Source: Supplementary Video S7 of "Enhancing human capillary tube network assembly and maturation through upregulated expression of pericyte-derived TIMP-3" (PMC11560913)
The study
The authors grow human umbilical vein endothelial cells (ECs), alone or with human brain vascular pericytes, in 3D type I collagen gels in serum-free medium with defined growth factors. They test what raising pericyte TIMP-3, a metalloproteinase inhibitor, does to capillary tube assembly.

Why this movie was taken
It is the EC-pericyte co-culture with doxycycline (1 µg/mL), which switches on a TIMP-3 transgene in the pericytes. Companion movies show ECs alone with or without doxycycline, and co-cultures without it. Single panel, grey transmitted light, 10x objective. The pericytes also carry GFP, but no fluorescence is shown, so the two cell types are not colour-coded. Imaged from 72 to 120 h of culture, one image every 15 min. The printed clock starts at 0 and ends at 21:15, probably after passing 24 h once (about 45 h in all). Scale bar 100 µm.

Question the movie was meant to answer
What do the tube networks look like, and how do they change over this period, when pericyte TIMP-3 is induced?

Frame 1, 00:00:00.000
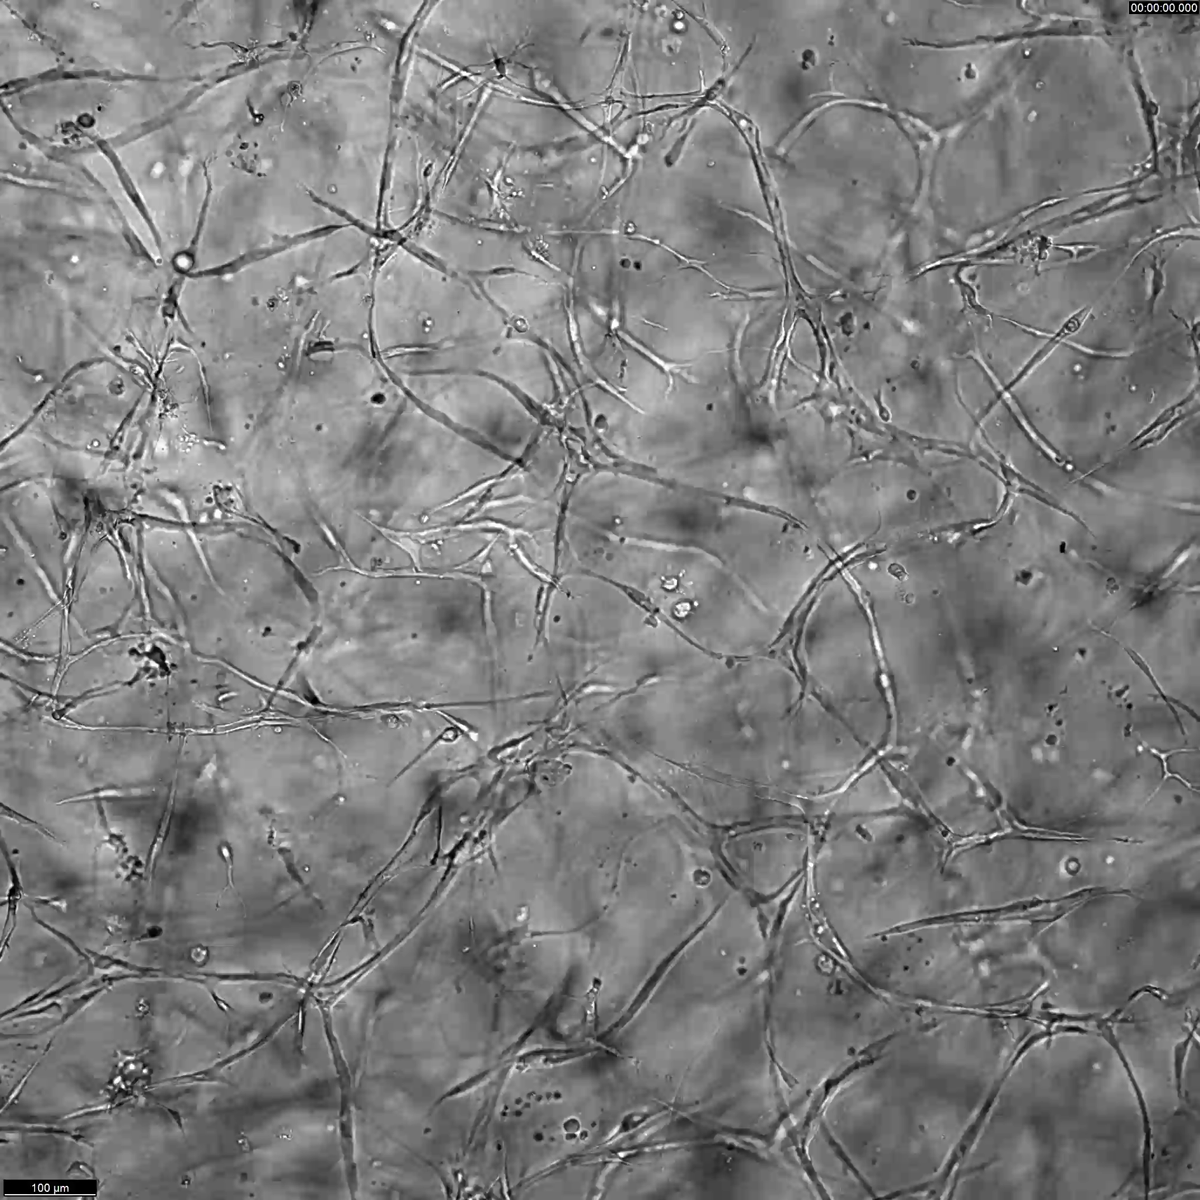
Endothelial cells have joined end to end into a branched, three-dimensional network within collagen I, sharing the gel with pericytes that cannot be told apart from them reliably here without the GFP channel. In related collagen cultures, endothelial cells use the membrane protease MT1-MMP to cut the matrix, merge vacuoles into lumens and leave tunnels behind them. Pericytes move through these tunnels onto the tubes, keep them narrow and help build basement membrane. TIMP-3 blocks MT1-MMP and other metalloproteinases, so raising it in pericytes could either protect tubes from excess proteolysis or starve them of the matrix cutting needed to widen and to let pericytes travel. The movie tests how that balance falls.

At 72 h of culture, assembly is well advanced: long, slender processes meet at multi-way junctions and enclose large areas of uninvaded collagen. Most are only about 10–15 µm across, and no broad, clearly open lumens stand out, though some parallel-edged segments may be hollow. Many branches end in tapered or finely forked tips, probably still exploring the matrix. Rounded cells and granular clumps probably include dying cells. The narrowness fits restrained proteolysis, but normal pericyte coverage could also produce it, and one frame cannot separate them.

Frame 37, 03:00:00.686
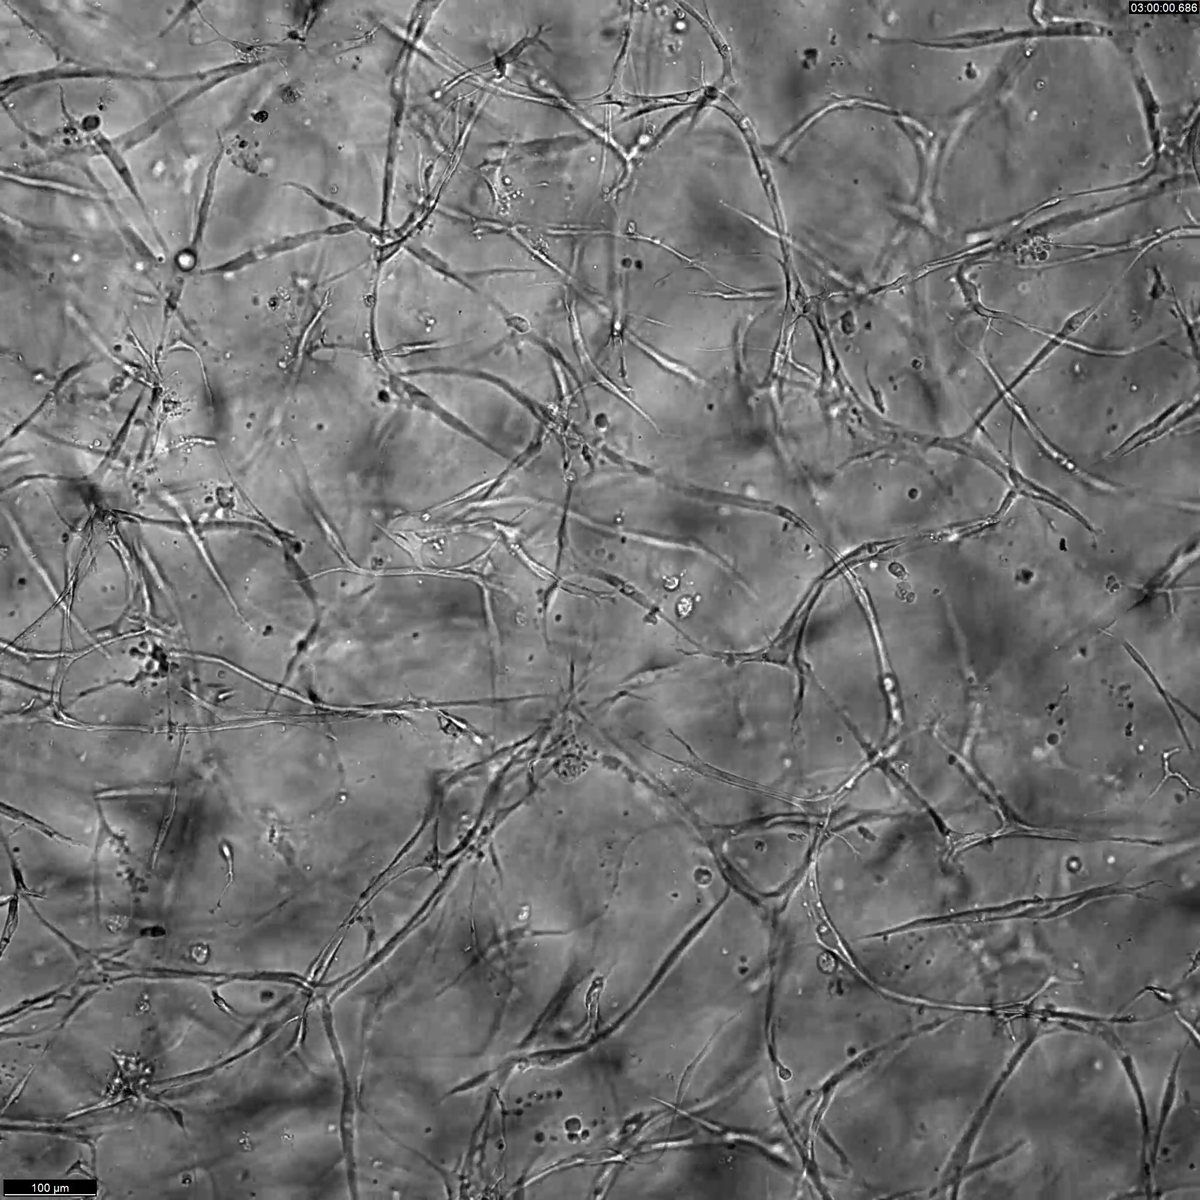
The cells keep the network's layout while remodelling its free ends. Most main cords and junctions persist over these three hours, so the assembly is stable but not static. On the left, one spike-like tip below the dense multi-branched junction advances into the collagen by roughly 50 µm, about 15 µm/h. Toward the upper right, a tapered process lengthens toward a neighbouring branch point and now appears to bridge the gap, though overlap at different depths could mimic a join. Other protrusions fail: a small cell beside the long horizontal cord withdraws its thin process early in the interval. Near the centre-left, a cell keeps a thin, sheet-like spread between branches.

Tip advance suggests that TIMP-3 induction has not abolished invasion, perhaps because inhibition is incomplete, or because these tips follow existing tunnels or squeeze between fibrils. Cord width hardly changes and no wide lumen opens, which fits restrained matrix cutting but equally fits pericyte-supported narrow tubes.

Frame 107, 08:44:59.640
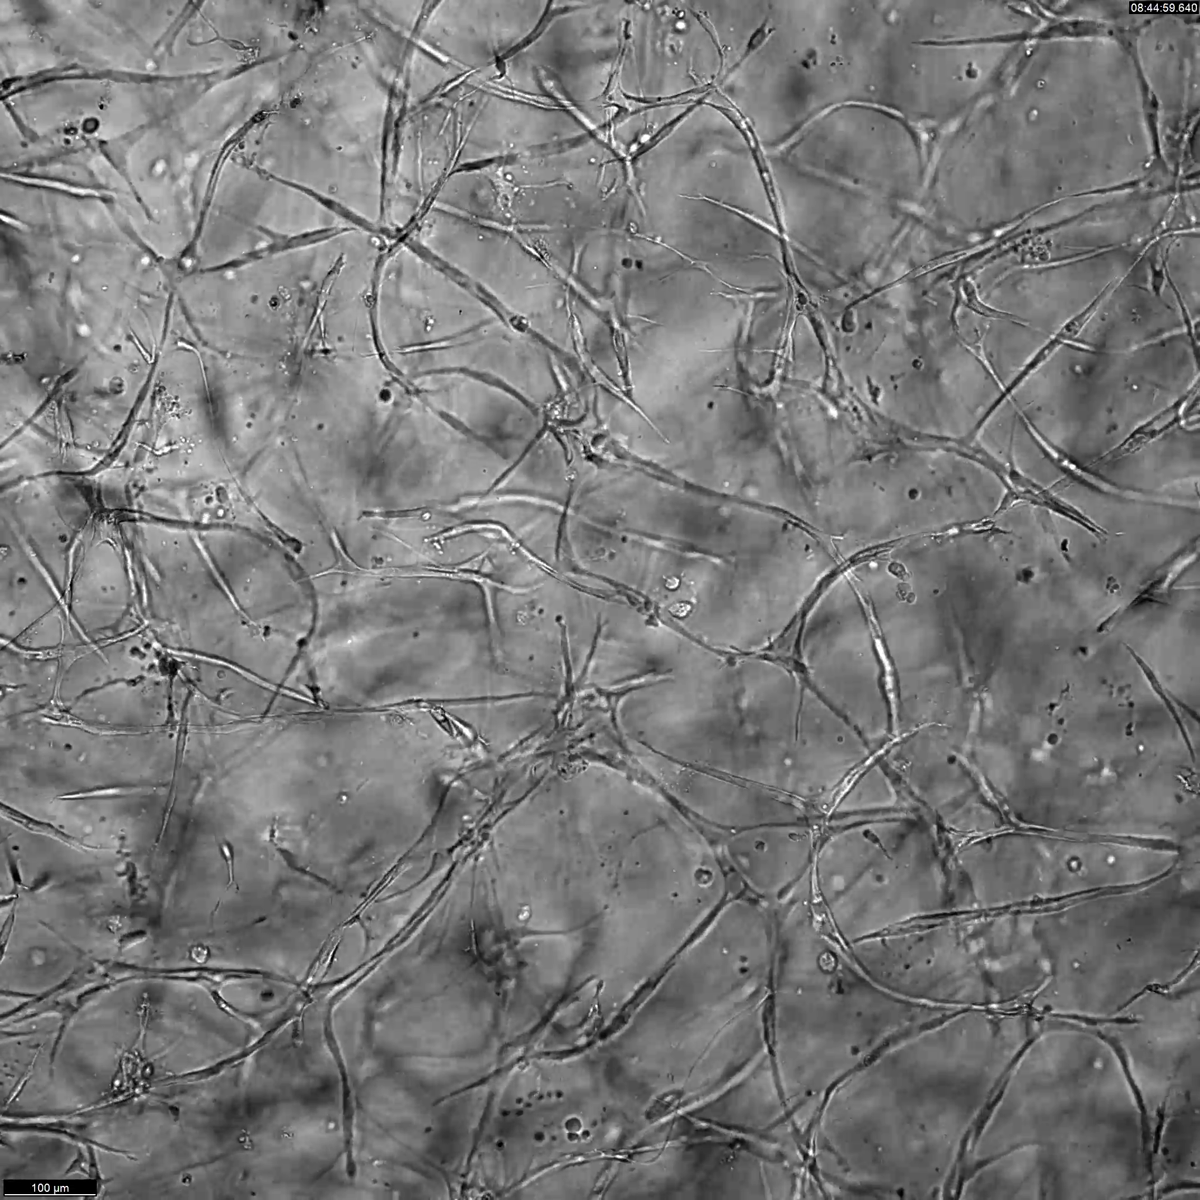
The cells are consolidating the network, merging loose processes into continuous cords and pruning others. On the left, the tangle of fine processes between the upper junction and the dense junction resolves late into one smooth cord. Centre-left, the sheet-like cell gives up its spread form by mid-interval, leaving slender, curved processes, probably as cortical contraction outcompetes protrusion. On the far right, two separate tips converge into a hairpin, and above it a diagonal branch reaches the upper cord, although overlap in depth could mimic either join.

Toward the upper right, the fine bridge seen at 3 h fails: it thins by 4–5 h and its tip draws back, leaving a gap of about 50 µm. First contact therefore does not guarantee a lasting link, perhaps because adhesion or cytoplasmic filling came too late. One arm of a small loop in the lower right centre also fades.

The spike that advanced earlier has nearly stopped, while fresh protrusions emerge from the central junction, so invasion is intermittent. Cords remain narrow and no broad lumen opens. That fits TIMP-3 limiting the matrix cutting needed for widening, but pericyte coverage remains an alternative.

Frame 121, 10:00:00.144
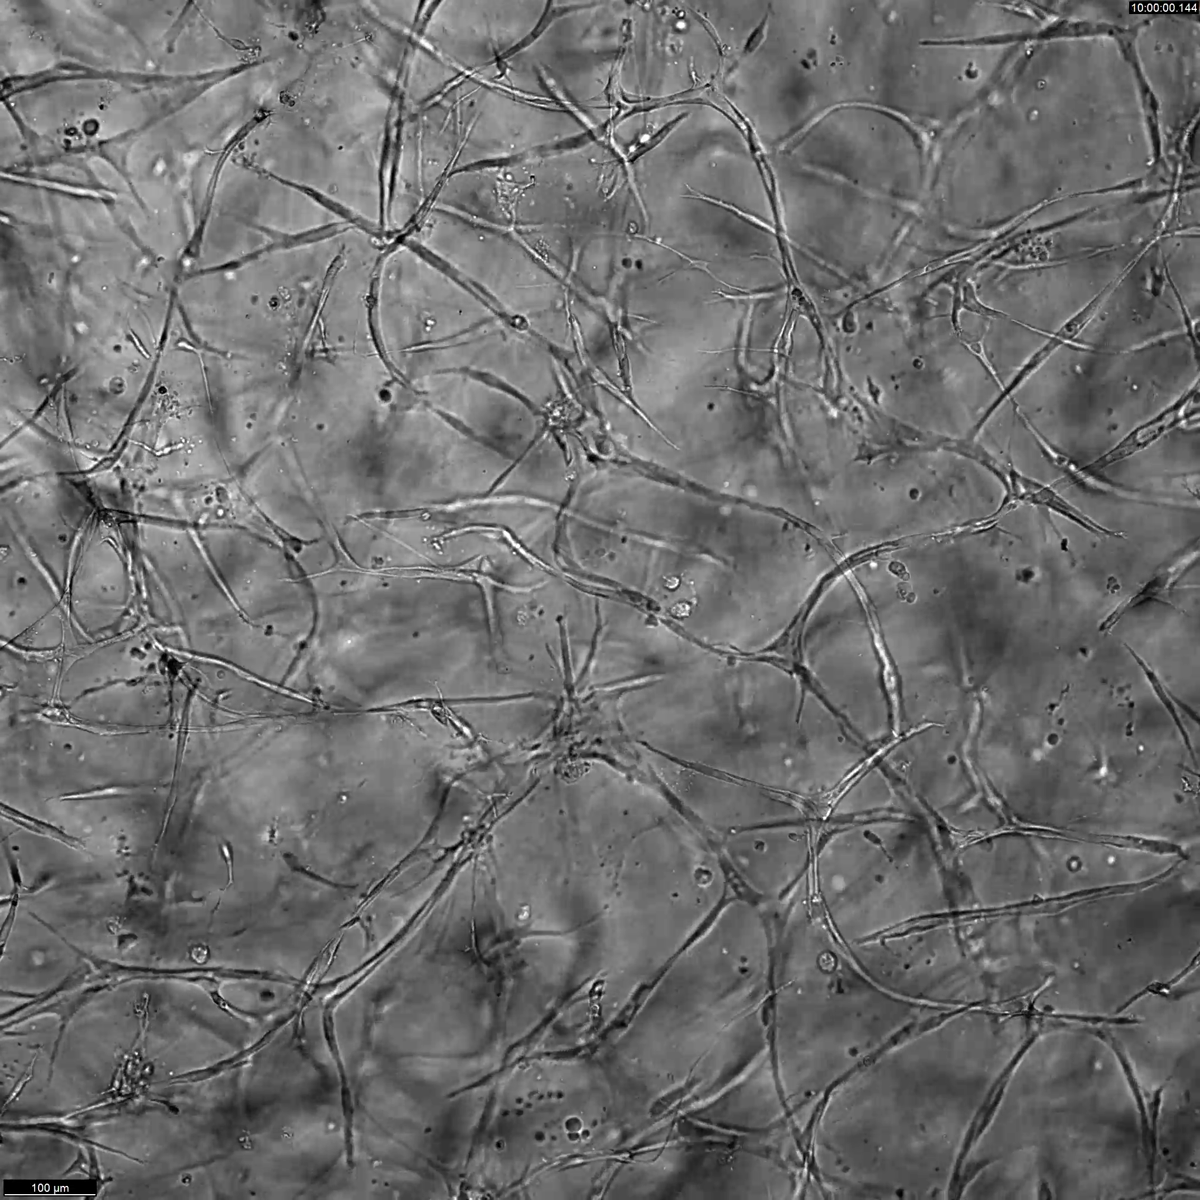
The cells mostly hold the network in place over these 75 minutes and confine remodelling to a few free ends. Of the protrusions from the central junction, one grows upward by only about 15 µm, most of it in the first half hour, and then pauses some 10 µm short of the cord above. Its neighbour stalls, while a third, short process sprouts beside them. On the far right, a tapered process thickens along a thread that already crossed the curved cord and met the junction beyond, so its cell is probably moving cytoplasm into an existing link rather than cutting a new path. Left of the granular junction, the free end of a short curved process draws back slightly.

Growth that differs between adjacent tips suggests local control, probably through adhesion, actin dynamics and access to soft or already opened matrix, rather than a uniform block on motility. The hairpin persists, supporting a lasting connection. Cords do not visibly widen, but this interval is too short to tell whether TIMP-3 restrains lumen expansion or pericytes are simply stabilising narrow tubes.

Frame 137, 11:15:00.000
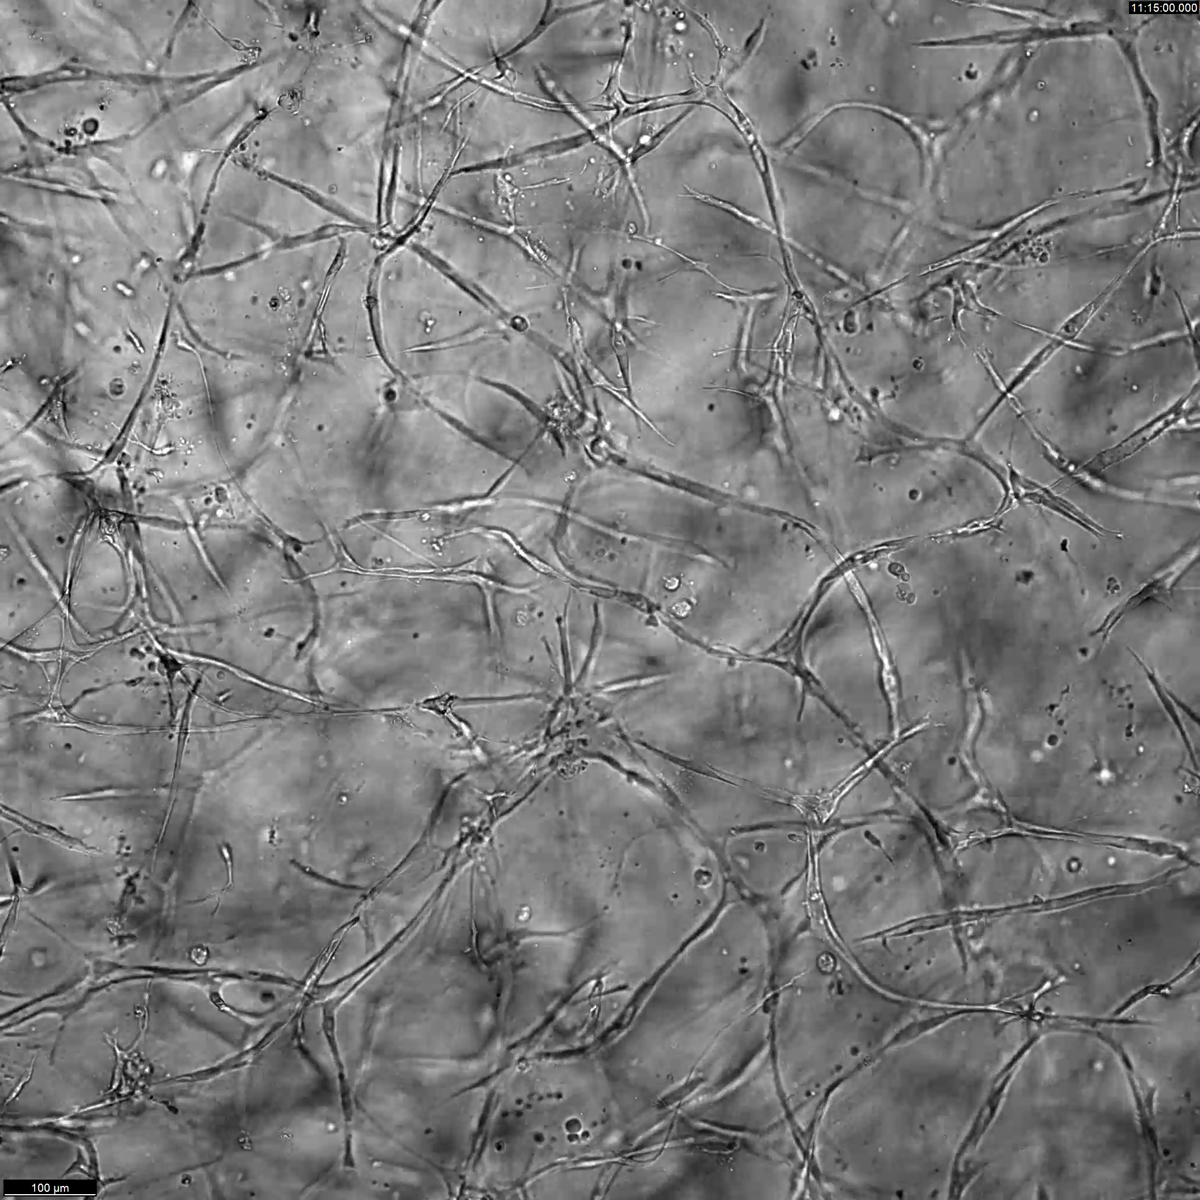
The cells are pruning unsupported branches while holding on to most connected cords. On the left, the short branch hanging below the horizontal cord pulls its free tip back by roughly 40 µm, and a nearby curved branch shortens less. The curved process left of the granular junction also keeps withdrawing, so its slight retraction in the last note was the start of a real loss. These tips retreat faster than the early spike advanced, probably because adhesions release and actomyosin contraction reels the process in, which needs no matrix cutting. The small cell beside the long horizontal cord has likewise drawn itself into a compact knot on it.

In the last half hour a connected part also weakens: the segment just above the left-hand branch point thins, darkens at its base and begins to break into small swellings. The cell there may be contracting or becoming injured.

Most junctions persist, so this is largely selective trimming. In related cultures, unchecked MMP-1 and MMP-10 activity makes whole networks collapse, and TIMP-3 opposes this. The absence of collapse here is consistent with that protection but does not prove it. No cord visibly widens.

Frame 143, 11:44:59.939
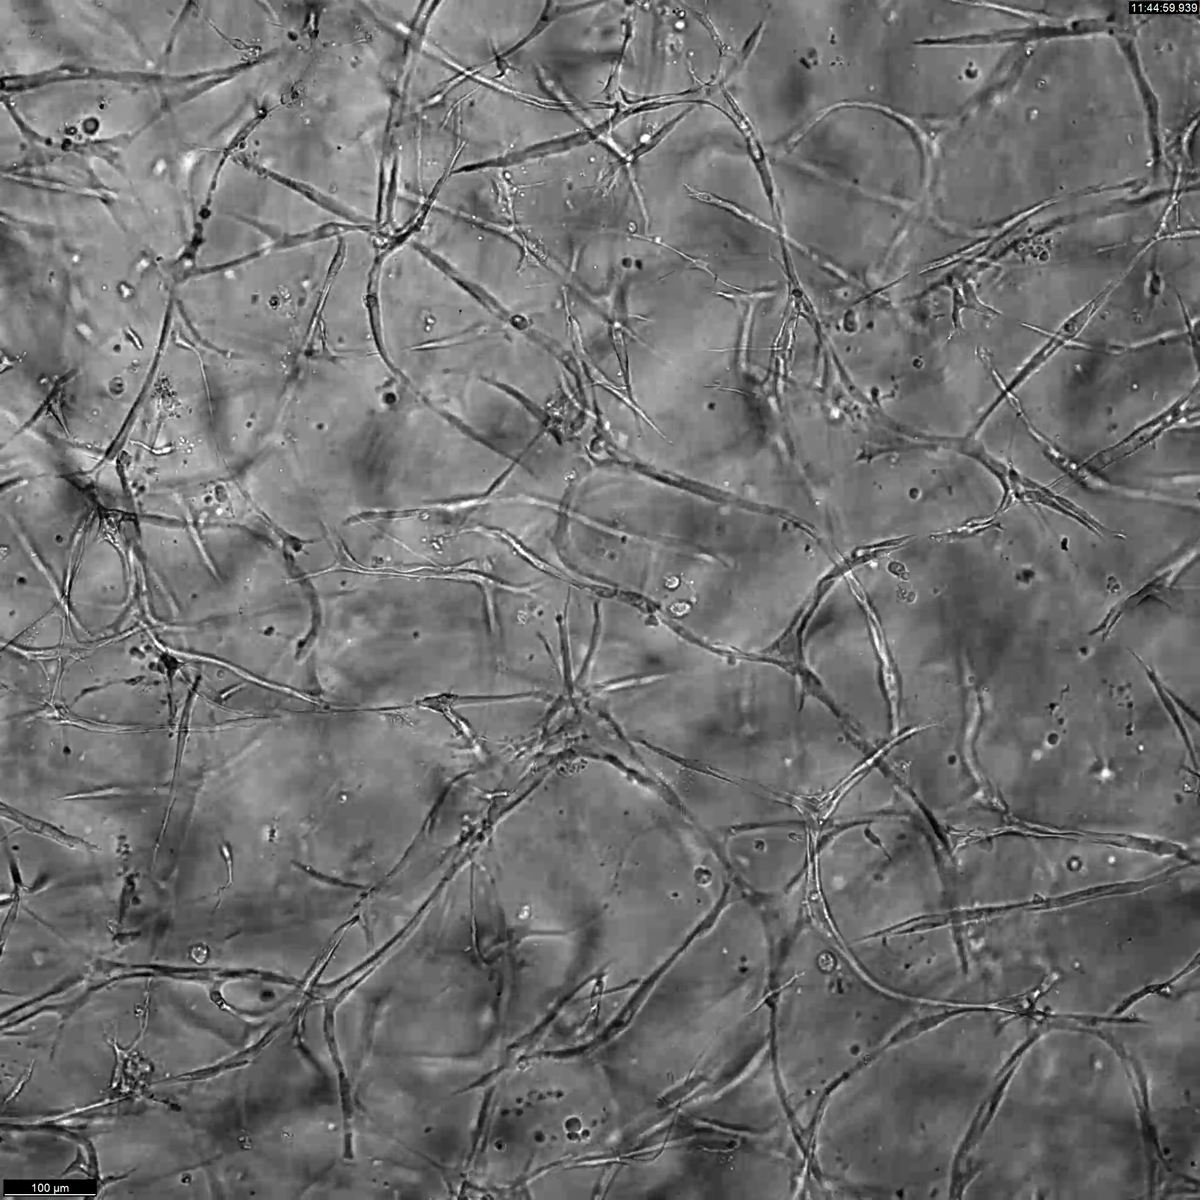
One cell in the upper-left cord is probably collapsing or breaking up, while the network around it holds. The segment just above the left-hand branch point had already thinned and begun to swell in places by 11:15. By 11:30 it has gathered into dense, dark beads joined by thin stretches, and these remain at the end, so beading took less than an hour from a smooth start. It could mark early apoptosis, with the cell shrinking and blebbing, or a process that pearls as its adhesions loosen and its cortex contracts. A death marker would be needed to choose, and the cell could be endothelial or a pericyte. The segment still appears connected, so this is not yet a lost branch.

The short branch below the horizontal cord draws back only another 10 µm or so, extending the earlier pruning. Neighbouring cords show no spreading collapse, and none visibly widens. The damage is therefore local, and half an hour reveals nothing new about how TIMP-3 affects lumen expansion.

